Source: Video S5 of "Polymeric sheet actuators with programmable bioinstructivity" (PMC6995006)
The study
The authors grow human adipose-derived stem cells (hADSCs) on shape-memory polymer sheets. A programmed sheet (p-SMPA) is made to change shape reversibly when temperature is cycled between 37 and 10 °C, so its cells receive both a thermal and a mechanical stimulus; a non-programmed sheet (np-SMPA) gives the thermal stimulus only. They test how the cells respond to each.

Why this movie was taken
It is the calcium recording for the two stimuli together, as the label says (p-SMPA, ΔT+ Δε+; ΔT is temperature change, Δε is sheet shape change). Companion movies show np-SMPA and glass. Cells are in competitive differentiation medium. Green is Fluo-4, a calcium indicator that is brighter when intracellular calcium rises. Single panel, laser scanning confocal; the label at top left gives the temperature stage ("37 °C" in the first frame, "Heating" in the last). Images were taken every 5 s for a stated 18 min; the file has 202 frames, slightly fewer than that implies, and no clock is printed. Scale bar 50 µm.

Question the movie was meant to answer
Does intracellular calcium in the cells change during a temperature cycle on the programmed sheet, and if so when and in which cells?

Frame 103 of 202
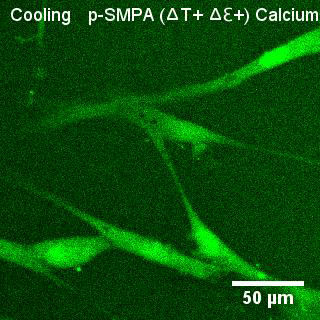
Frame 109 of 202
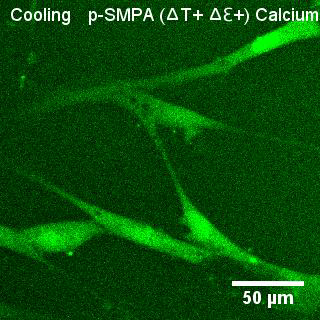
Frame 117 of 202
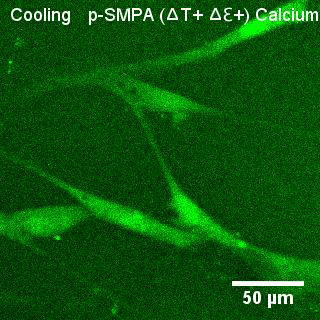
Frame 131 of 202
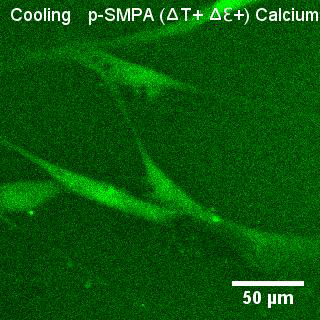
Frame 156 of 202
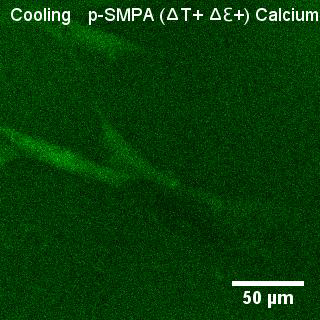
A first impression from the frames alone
Two cells lose their raised signal during continued cooling while the cell between them keeps it. The left-hand cell's bright oval fades from about 9 min. The right-hand cell's oval fades from about 9.7 min and is gone by about 11.6 min, while the spindle cell touching the left-hand cell stays brightest to frame 150. Colder cells should clear calcium more slowly, since PMCA and SERCA are temperature dependent, so recovery during further cooling is unexpected. Inference: entry may close or inactivate (a TRP channel adapting, or membrane tension relaxing), or some cells may retain more pump or sodium-calcium exchange. A flat tilting sheet should not dim the cells on both sides and spare the middle one, though a curved sheet or different nuclear heights might.

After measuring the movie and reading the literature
Cold-triggered calcium signal fades unevenly between neighbouring cells
In one field of stem cells on a moving polymer sheet, cooling raised a calcium signal that then faded in all four measurable cells while cooling went on, strongly in three and only by about half in the fourth; the paper's own plots already show such fading, including on plain glass.

Cooling adipose-derived stem cells from 37 toward 10 °C raises their Fluo-4 signal. The first reader saw two cells then lose the signal during further cooling while a spindle cell between them kept it.

Nothing available can settle this completely: there is no z-stack, reference dye or second cycle, and the right cell partly fails its focus check. With that said, tracking confirms unequal fading but changes the description. All 4 of 4 measurable cells fade. The left cell falls from 191 to 86 units (37 °C baseline 71), the right from at least 187 to about 70 (baseline 56), and the upper cell, which began earlier, from 192 to 90 (baseline 70). The spindle also declines, from 170 to about 128 (baseline 74), but keeps 55% of its rise. So three cells lose about 85% of their peak rise and one loses about 45%.

The movie contains its own focus test. At frame 98 focus is plainly lost; left, spindle and upper cells dim together, and left and spindle recover. A speck beside the left cell loses over half its intensity then, yet stays constant during that cell's later fade. The left fade is therefore not defocus, gain change or bleaching. For the right cell, the spindle's tip 36 pixels away falls 27% while the right cell falls 66%; but its edges soften to the width seen in the known defocus and a nearby speck dims 31%, so its final level may be exaggerated.

The other substrates are mixed. On glass, 9 of 9 cells fade in cooling, with no actuation; but all nine end below their starting level, and of two usable granules one held (about 10% loss) and one did not. On np-SMPA, 3 of 5 regions fall by 14-31% and 2 of 5 hold, so strong fading is not universal.

The paper plots the same behaviour: a steep glass decay in Fig. S5A, two single p-SMPA cells decaying at 10 °C in Fig. S5G, and a falling p-SMPA mean with wide error bars in Fig. 2D. Cells held at 10 °C sit low (Fig. 2C). The passages read do not discuss the decay.

The best reading is a transient cold response with variable decay. Slower pumps do not make it surprising, because calcium falls once entry drops below removal. TRPM8 desensitisation would fit but was not tested, nor were pumps, exchanger, tension or lineage. What is left as new is a comparison of four cells in one cycle, of a kind ordinary cell variation would give. Interest is low.

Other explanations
1. Focus makes the whole difference (about 10%). For: rising background, R softening. Against: constant L speck; known defocus dims L, S and U together; S edge stays 2.4-2.7 px; S tip beside R holds.

2. Focus exaggerates R only (about 40% as a partial contributor). Charging the whole 31% speck loss to focus would leave R near 1.7 times baseline, equal to S, though still down from at least 3.3 times.

3. Bleaching or gain change (under 5%). Against: steady 60-frame baselines; S, U and the L speck do not follow L or R.

4. Relaxing tension as main cause (about 10%). For: np-SMPA, which does not actuate, fades less. Against: glass fades strongly with no actuation.

5. Stable pump, exchanger or lineage differences as the source of unequal rates (about 25%). No marker data and no repeat cycle.

6. Dye leak or dye temperature dependence (about 5%). It should act alike on all cells; S and 2 of 5 np-SMPA regions hold.

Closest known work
NEAREST: PMC6995006 (source, opened). Same cells and stimulus; plots decay in the cold (Figs 2D, S5A, S5G). Left as new: only the side-by-side comparison of four cells in one field.

- PMC10716030 (opened in passages): fura-2 rise in mouse MSCs on cooling, reduced by a TRPM8 antagonist. Differs: whole-field averages; no per-cell decay in the passages read.
- PMC7153793 (opened in passages): calcium- and PIP2-dependent TRPM8 desensitisation. A possible mechanism, not shown in stem cells.
- PMC4591370 (opened in passages): model of transient cold response by TRPM8 desensitisation in nerve endings.
- PMC9890232 (abstract only): STIM1/ORAI1 cold entry in neurons; another possible entry route.

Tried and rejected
- Unmasked tracking stuck at image edges for L and T; replaced by a check.
- The top-right cell leaves under the label; not used.
- Edge-width fits for L unreliable because of its shape.
- First speck measurement failed for R (window too small); redone.
- Spot search in S6 found only the scale bar and its text, so S6 has no focus speck; in S7 most hits were also text and only two granules were usable.
- Frames after about 153 not used: brightness, background and plane change abruptly.
- Earlier draft gave glass as 8-36% of peak; the values in a check give 11-36%.

